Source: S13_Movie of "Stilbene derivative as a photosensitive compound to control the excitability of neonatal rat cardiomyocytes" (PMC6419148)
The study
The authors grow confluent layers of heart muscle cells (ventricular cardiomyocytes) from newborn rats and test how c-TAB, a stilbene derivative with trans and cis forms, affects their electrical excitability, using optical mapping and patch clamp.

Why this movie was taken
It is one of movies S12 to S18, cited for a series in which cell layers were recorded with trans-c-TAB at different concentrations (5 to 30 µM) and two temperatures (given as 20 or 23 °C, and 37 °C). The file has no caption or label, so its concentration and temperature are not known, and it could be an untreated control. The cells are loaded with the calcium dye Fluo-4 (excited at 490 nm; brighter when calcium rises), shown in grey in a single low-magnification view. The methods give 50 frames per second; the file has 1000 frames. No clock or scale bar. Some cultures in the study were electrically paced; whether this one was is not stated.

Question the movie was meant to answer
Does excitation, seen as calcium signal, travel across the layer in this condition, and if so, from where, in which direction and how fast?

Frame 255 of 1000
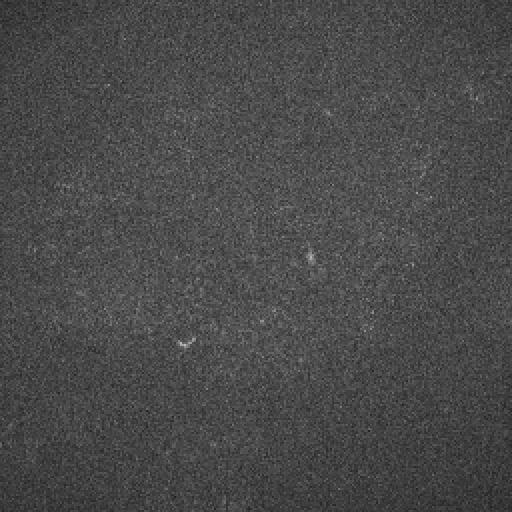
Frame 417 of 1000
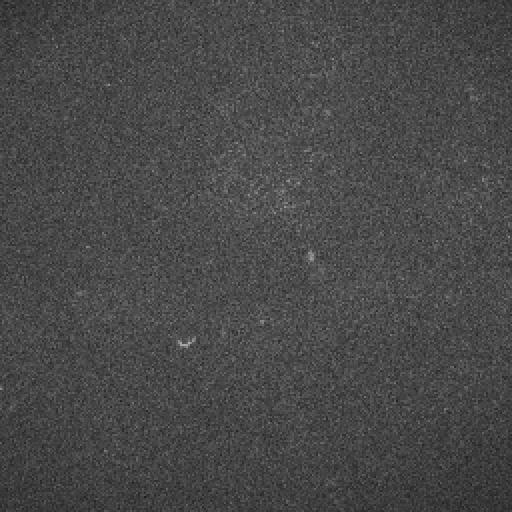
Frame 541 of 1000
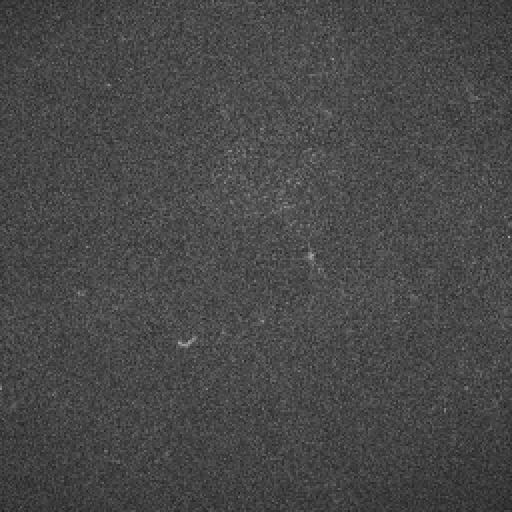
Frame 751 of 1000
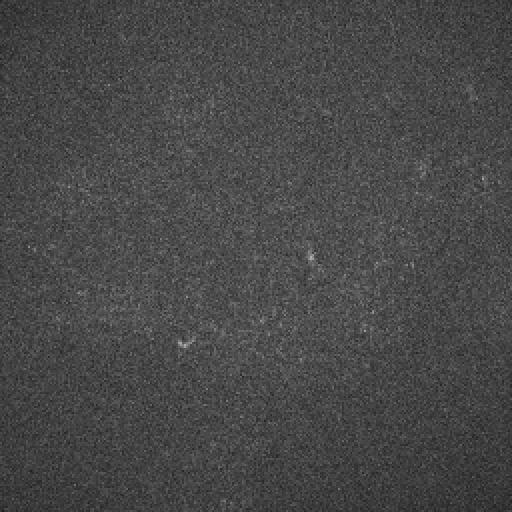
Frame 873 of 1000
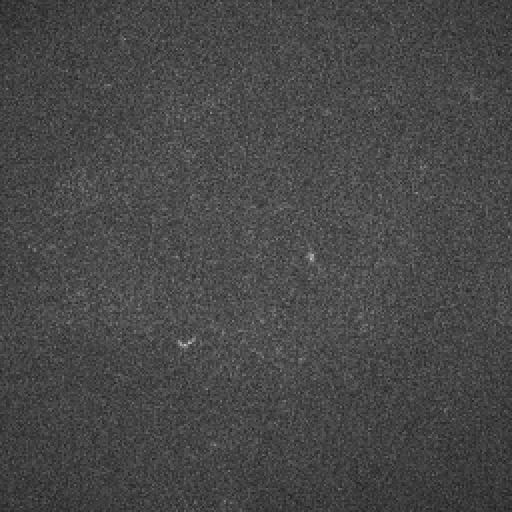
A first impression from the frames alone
Period-2 timing beside the core, in opposite phase on two sides. Frame-by-frame timing in the notes gives intervals near the core that alternate between about 54 to 60 and 64 to 70 file frames. Cells left of the core do the reverse of cells below it, while the mean turn stays about 62. Opposite phase on two sides with an unchanged mean favours a tip that moves between two paths over a simple alternation in turn time. Alternating conduction in part-recovered tissue (spatially discordant alternans) is the main rival.

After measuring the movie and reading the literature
Spiral wave in heart cells alternates two turning points
In one recording of a sheet of newborn-rat heart cells given a low drug dose, a rotating calcium wave turned around two places about 42 pixels apart on alternate turns (15 of 15 turns), so cells on opposite sides of its centre beat with opposite long-short rhythms.

What cannot be tested comes first: there is one dish, one ten-second record per dose and no voltage, so neither drug causation nor refractory block is shown.

The movie shows a calcium spiral turning clockwise on screen (below, left, top, right) in the upper middle of the sheet. The supplement identifies it as 5 uM trans-c-TAB at 37 C, with S12 as control.

The alternation is real. From the third interval, those below the core average 28.7 and 33.0 kept frames in turn; left of it the order is reversed; the mean is 30.9 to 31.0 on both sides. A common timing fault cannot speed one side and slow the other at once. Sixty-eight per cent of 2,367 measurable blocks carry an odd-even offset, so it is layer-wide, largest beside the core. The same measure recovers injected alternation of one or two frames and finds almost none in S12.

Following the front round the loop, below to left takes about 9 frames on 7 of 7 A turns and 13 on 6 of 6 B turns; the return takes about 20 on both. Small opposite differences along the return cancel. One net alternating delay is enough to give opposite phase on its two sides, so the reader's argument is weak, although its preferred answer survives a better test: the tip sits at an upper site on even turns and a lower one on odd turns, 15 of 15, 42 pixels apart (p=0.0012). In S12, at the same site, the two coincide.

A patch at the core fires every second turn in 6 of 8 intervals, and the two-turn average shows the front crossing there on one turn and pivoting below it on the next. The inferred loop: a long interval lets the patch recover, the front arrives early, the short interval that follows blocks it, and the detour makes the front late. Against this, the patch followed its first two intervals 1:1 while the tip already alternated, and neighbouring sites are mixed. In S14 it follows 13 of 13 waves, though outside the core.

Calcium amplitude does not alternate at 7 of 7 sites; duration was not measured. Gradual far-field sign changes leave a role for discordant alternans. The right-hand domain slips once without disturbing core parity.

The paper reports only speed against dose. Nearest opened is PMC5552747: period-2 calcium spirals with anti-phase regions, but with spiral position unaffected. Left as new is the switching tip and the same-field control without it. S14 has its spiral elsewhere, reversed, with weak alternation. This is a new case of a known kind.

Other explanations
1. Spatially discordant alternans as the primary cause. For: gradual sign changes in the far field (upper left and y about 48 blocks, a check map) look like nodal lines; it overlaps with a period-2 spiral, which needs a phase flip around its core. Against: no amplitude alternation at 7 of 7 sites, no net alternation in left-to-below transit. Duration alternans was not tested. About 0.2.
2. Forcing by the right-hand domain, itself near 2:1. Against: its intervals (65, 59, 65, 57, 62, 55, 42, 62) slip once near kept frames 380-422 with no change in core parity, and it is near 2:1 in S12 without core alternation. Rests on one slip. About 0.05.
3. Timing error or noise. Against: opposite signs on two sides at once; absent in S12, recorded and filtered alike. Under 0.01.
4. Faulty tip detection. Phase singularities are unreliable along block lines, so exact paths are approximate; transit times and averaged raw frames show the same switch. About 0.05.
5. Spontaneous switching between states, unrelated to drug. Not excluded; rivals the drug claim only.

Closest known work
Nearest opened: PMC5552747 (passages). Newborn-rat cardiomyocyte sheets with free and anchored period-2 calcium spirals, anti-phase regions, nodal lines at half frequency, odd nodal-line parity at the tip. Same: cells, calcium, period-2 spiral with anti-phase sides. Differs: calcium amplitude and duration alternate there and spiral position is described as unaffected; here the tip site alternates, with no amplitude alternation found. What is left as new: that tip switch at a 2:1 patch, and a same-field control spiral without it.
PMC11458432 (passages): discordant calcium alternans, one alternating spiral, local N:M conduction; substrate stiffness, not drug.
PMC4452796 (passages): reentry with a slow region near the core, stable period; no period-2 in passages read.
PMC4935945 (abstract opening only): alternans, Wenckebach block, self-terminating spirals at heterogeneities; simulation.
Recalled, not opened: Hwang, Kim, Lee, PNAS 2005, complex-periodic spirals in cardiac cultures from localized inhomogeneities, tips on complex orbits shaped by local block; probably nearer and may remove most of the novelty. Not found; a guessed PMC id failed. Kim et al., PNAS 2007 is in PMC5552747's reference list, not opened.

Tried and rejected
Right-domain forcing (slip without parity change). Time-base error (opposite signs at the same time). Amplitude alternation (0 of 7 sites). Half-frequency power alone: the right domain dominates it and pulls the peak to 59.35 rather than 61.8 frames. Steepest-rise maps were noisy inside the core; threshold crossings and singularity tracking used instead.
Measurements against or weakening my reading: patch 1:1 for its first 2 of 8 intervals, while the tip already alternates; mixed crossings at patch sites (15,27) and (13,27); patch signal in S12 too weak to score. Loop sites were chosen by hand after seeing maps, and 15 segments were tested uncorrected: besides the main ones, (10,22) to (10,24) (p=0.0012) and (10,24) to (9,26) (p=0.014) also differ, and (9,28) to (11,31) is reversed (5.3 vs 3.9, p=0.051), so alternation is not confined to one stretch, only its net. S14 has weak alternation. Local transit y24 to y38 is 7.1 frames in S13 and 6.5 in S12, only about 9% slower, against about 24% slowing plotted in Fig 5 at 5 uM, 37 C. S17 not opened (limit of five).

